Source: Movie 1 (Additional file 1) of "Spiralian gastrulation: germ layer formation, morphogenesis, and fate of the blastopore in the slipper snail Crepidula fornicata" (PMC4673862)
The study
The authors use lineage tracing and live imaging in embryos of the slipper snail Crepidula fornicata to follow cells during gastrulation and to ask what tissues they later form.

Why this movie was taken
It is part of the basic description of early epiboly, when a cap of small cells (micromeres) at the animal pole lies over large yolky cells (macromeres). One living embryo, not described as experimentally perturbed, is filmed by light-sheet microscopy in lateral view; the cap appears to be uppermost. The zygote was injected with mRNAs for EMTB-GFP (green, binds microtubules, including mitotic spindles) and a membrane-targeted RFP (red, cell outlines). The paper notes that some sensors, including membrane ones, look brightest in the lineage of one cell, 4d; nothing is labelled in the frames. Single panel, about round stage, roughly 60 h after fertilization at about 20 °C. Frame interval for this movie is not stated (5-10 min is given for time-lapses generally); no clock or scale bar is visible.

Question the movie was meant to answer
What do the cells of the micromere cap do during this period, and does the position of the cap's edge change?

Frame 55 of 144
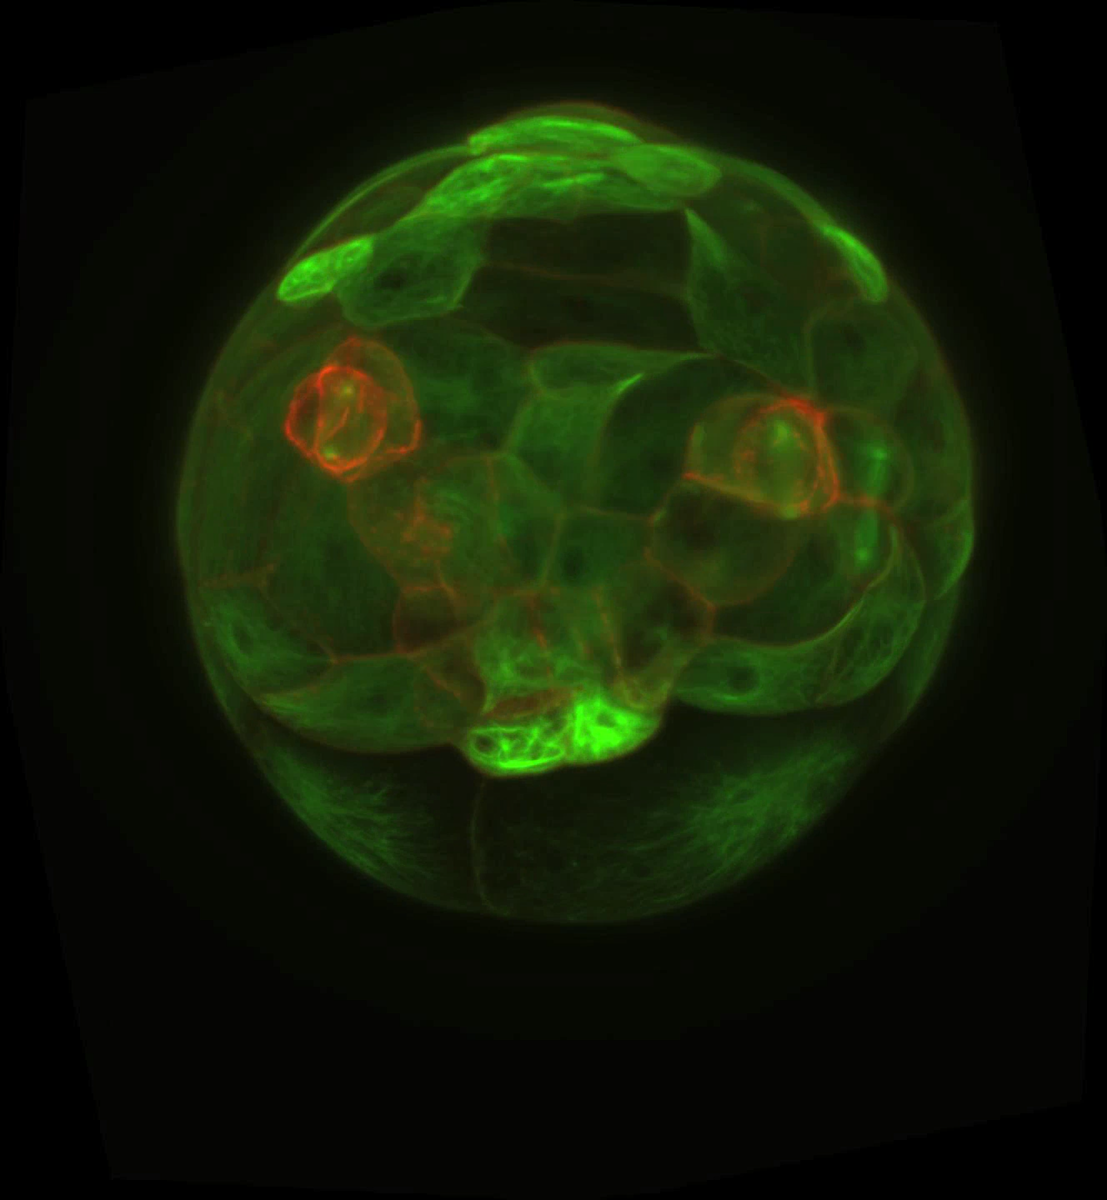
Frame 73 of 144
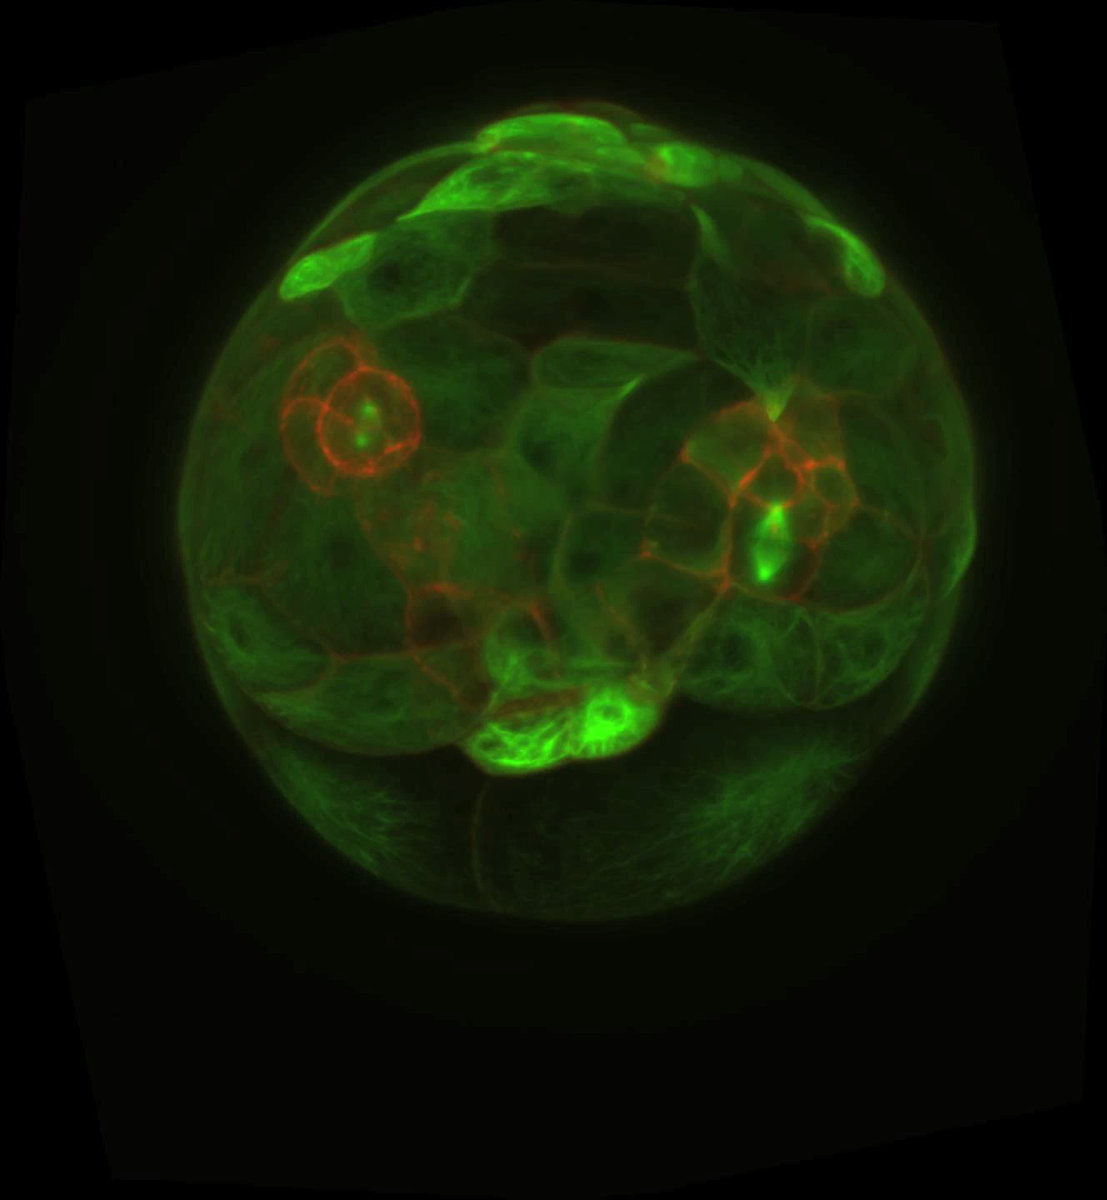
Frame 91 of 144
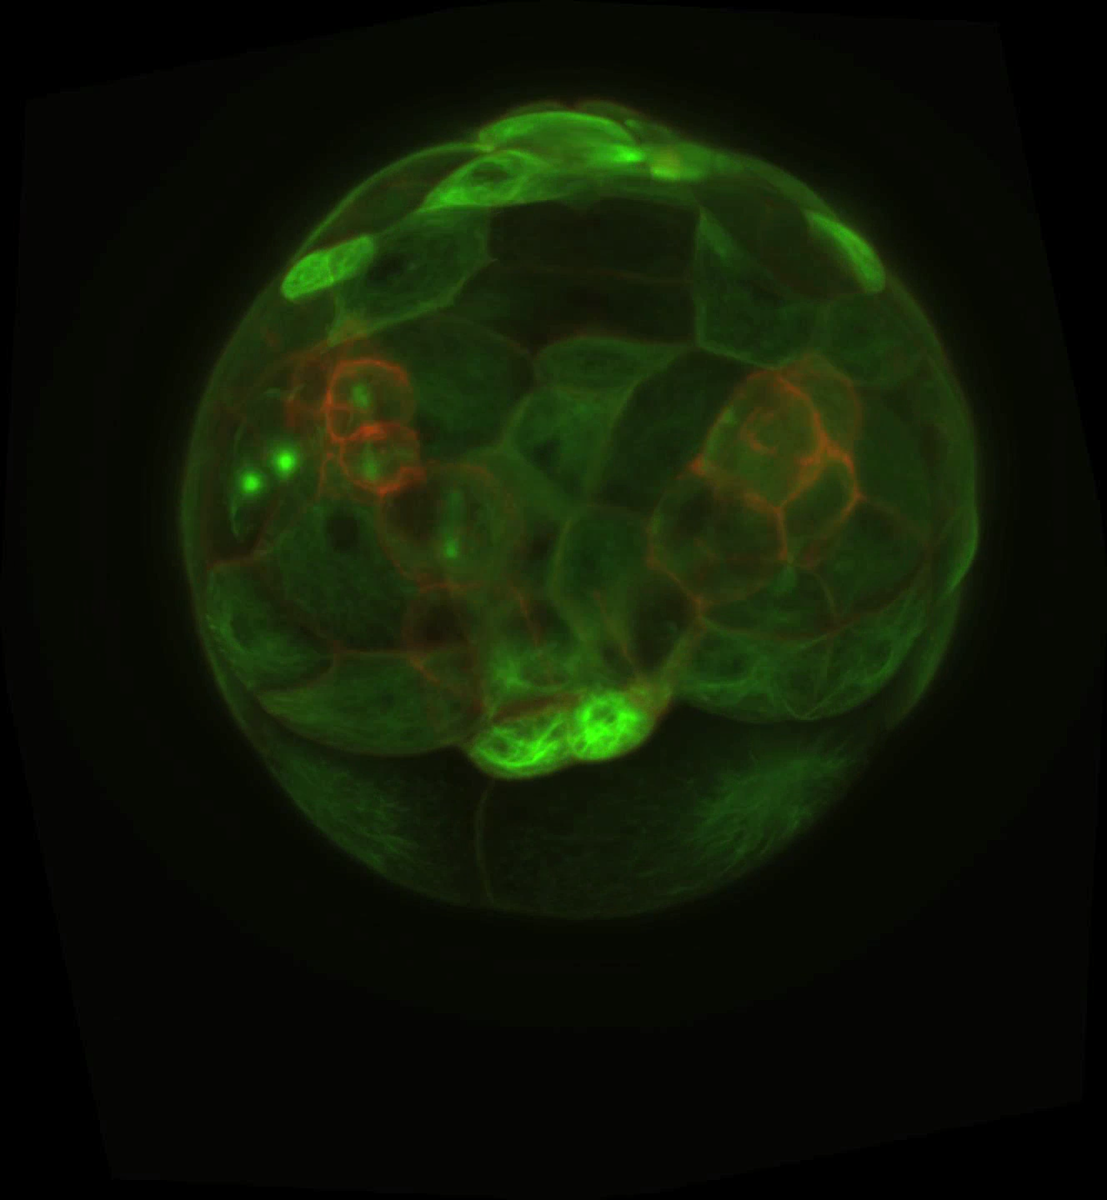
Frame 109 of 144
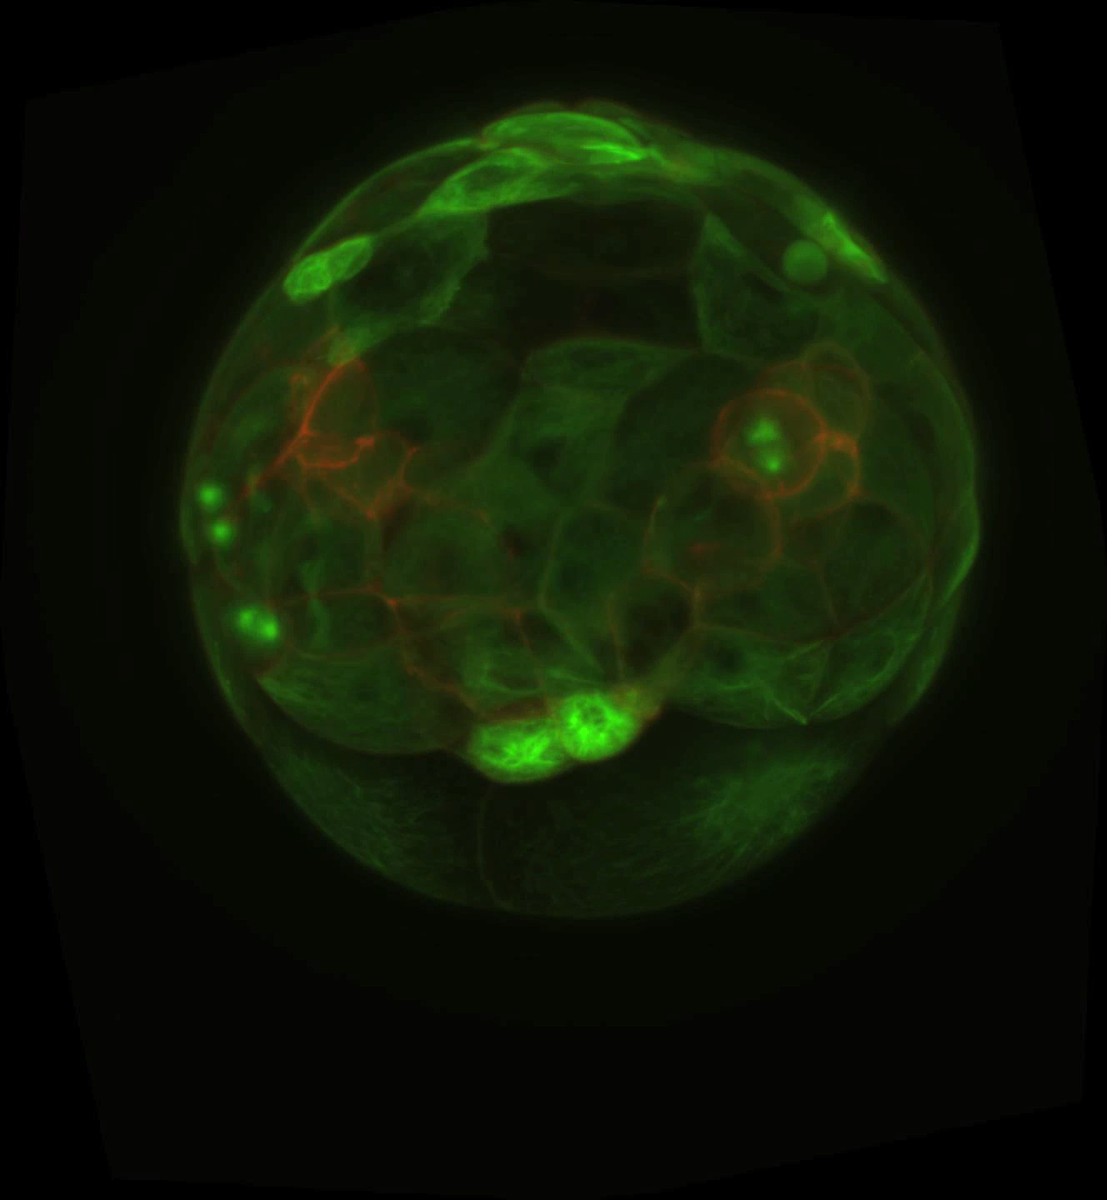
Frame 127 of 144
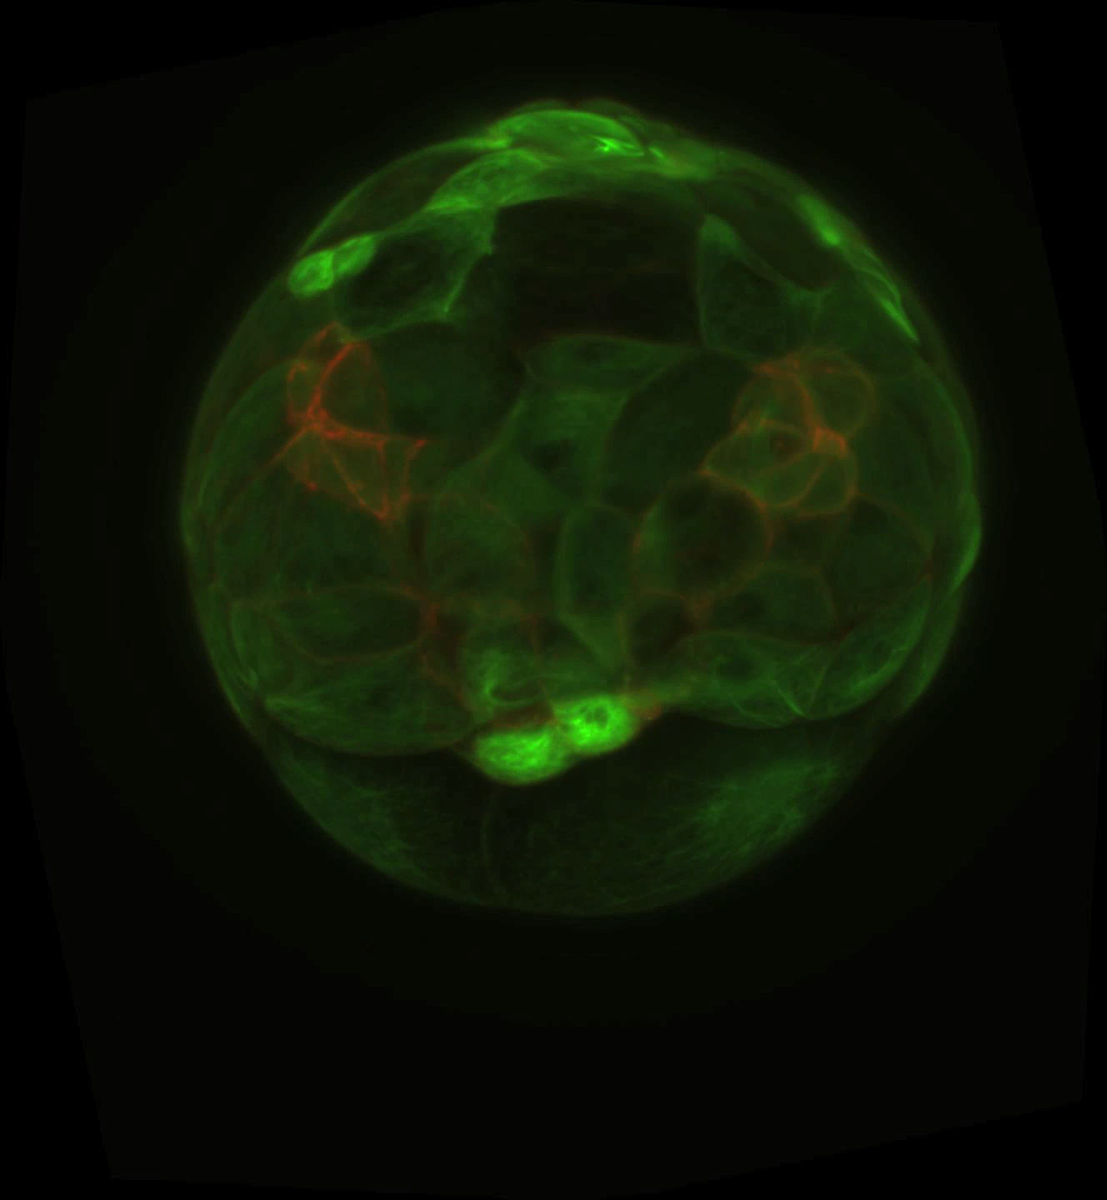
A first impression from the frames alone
Mirror-placed cap cells each form a transient microtubule-rich spike onto the RFP-rich cluster, about 20-25 frames apart. Seen: the cell above the right cluster is drawn to a bright, EMTB-rich point touching the cluster while a weakly RFP-labelled neighbour divides, and it relaxes by about frame 82. The matching cell on the left does the same at frames 94-103, brightest near 99-103, and blunts by 107-115 as lateral neighbours divide. The notes describe only the right case. The left spike follows division of the left medial RFP-rich cell, while the right spike precedes division of the right one, so it does not track that mitosis consistently. Inference: the cells may be anchored to the mesodermal cluster and passively stretched when dividing ectodermal neighbours pull the sheet, with microtubules bundling along the tension. An active protrusion that contacts the mesoderm is the alternative.

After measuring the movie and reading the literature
Cap cell corners sharpen as neighbours divide
In one snail embryo, a flat surface cell on each side was briefly drawn into a microtubule-rich point as a nearby cell divided and then relaxed; ordinary stretching is the likeliest cause, but force and real contact with the mesoderm were not tested.

What could not be tested comes first: depth, force, a delayed division and a second embryo. What follows is timing in one projected movie.

Early in epiboly the cap is a thin sheet with two clusters of membrane-RFP-bright cells, probably 4d mesoderm (assignment inferred; the paper labels the 4d clone in this embryo). The first reader saw a flat, microtubule-rich cap cell on each side drawn to a bright point on its cluster, right first and then left.

Both points are real (2 of 2), and an automatic search finds them unaided. The right border starts moving at frame 67, is displaced ~50 px by 74-75 and is back by 86; its bright area exists only at 71-77. The left grows from 90-92, peaks at 102 and is gone by ~112. Drift is below a pixel and tips are unsaturated.

Each point starts within about three frames of a spindle appearing in a nearby cell that is not RFP-rich: 67 on the right; 89 and 92 on the left. Each relaxes during or soon after that division. This favours the reader's passive-stretch idea over an active protrusion.

The cluster may not be needed. The left cell's medial corner brightens at 17-26 while a medial cell divides, and the right cell's upper corner sharpens at 39-53 after an animal neighbour divides, neither with a cluster at its tip. So 3 of 4 corner events begin during a nearby mitosis and the fourth after one.

The evidence against is substantial. Of 8 nearby divisions 3 made no bright corner, including the right lateral one at 45-57. The left onset also coincides with cleavage of an RFP-rich cell and with a weakly RFP cell's spindle, so its driver is ambiguous. The right RFP-rich mitosis moved the border ~20 px without brightening. The upper corner outlasts its neighbour's division, and a central corner brightens without an obvious driver. Division is therefore not sufficient, and cause is not shown.

The paper prints the left point, unlabelled, in Fig. 1v and Figure S1V, and reports no obvious lamellipodia or filopodia. The nearest work opened, in the same species, suggests later flat cap cells are passively stretched and under tension; Drosophila work shows microtubules follow cell shape. What is left as new is a transient, reversible, two-sided example, in one embryo. No other movie opened can test it. Interest is modest.

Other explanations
1. Cap cell anchored to the cluster and stretched as the cluster moves, ~16%. For: tips end on RFP-rich membranes; a red strand continues from the right tip; the cluster outline also moves at 66-70; the left onset coincides with cleavage of an RFP-rich cell; an RFP-rich mitosis moves the right border ~20 px. Against: two similar corner events have no cluster at the tip; the right spike does not coincide with a right RFP-rich mitosis.
2. Active microtubule-rich protrusion, ~9%. For: pointed, MT-rich; division is neither sufficient nor tightly phased. Against: smooth full return, broad triangular base, and the authors saw no obvious lamellipodia or filopodia in this movie.
3. Projection overlap or thickness change as the whole explanation, ~9%. For: Methods describe maximum projections. Against: continuous fans and a moving border.
4. Drift, bleaching or display, ~1%.

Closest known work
NEAREST: PMC5603038 (opened, passages). Same species and group: 1q2 and two 1d1-derived cells arrest and flatten into a provisional epithelium, perhaps passively stretched by neighbours; laser-burst cells retract as if under tension (data not shown). Same: flat cap cells probably stretched. Left as new: transient, reversible MT-rich corners timed near neighbour divisions, about 30 h earlier or more. I could not assign our cells to those lineages.
PMC5093320 (opened, passages): Drosophila microtubule alignment follows cell shape. Differs: whole-cell elongation, not transient corners.
PMC3724503 (opened, passages): 4d progeny lie deep to ectoderm, so overlap in projection is expected.
PMC4696517 (abstract only): rounding MDCK cells deform pillars. Differs: pushing, not pulling neighbours.
PMC7539203 (abstract only): mitotic rounding deforms surrounding tissue.
PMC4673862 (source, opened): the movie and Fig. 1v without this reading.

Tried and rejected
First right-tip ROI was contaminated by RFP-rich cells' spindles before 66 and after 95; replaced by smaller boxes and kymographs. Edge fit failed at right frame 68 and left 86-89. The automatic detector finds four corner events but not the long-lasting central corner, which its moving baseline absorbs. Red in the left spike rejected as codec bleed. A late midline streak (~138-144) left uninterpreted. No chance level was computed: too few events, neighbours chosen after the fact. Searches found no direct match, titles and abstracts only.

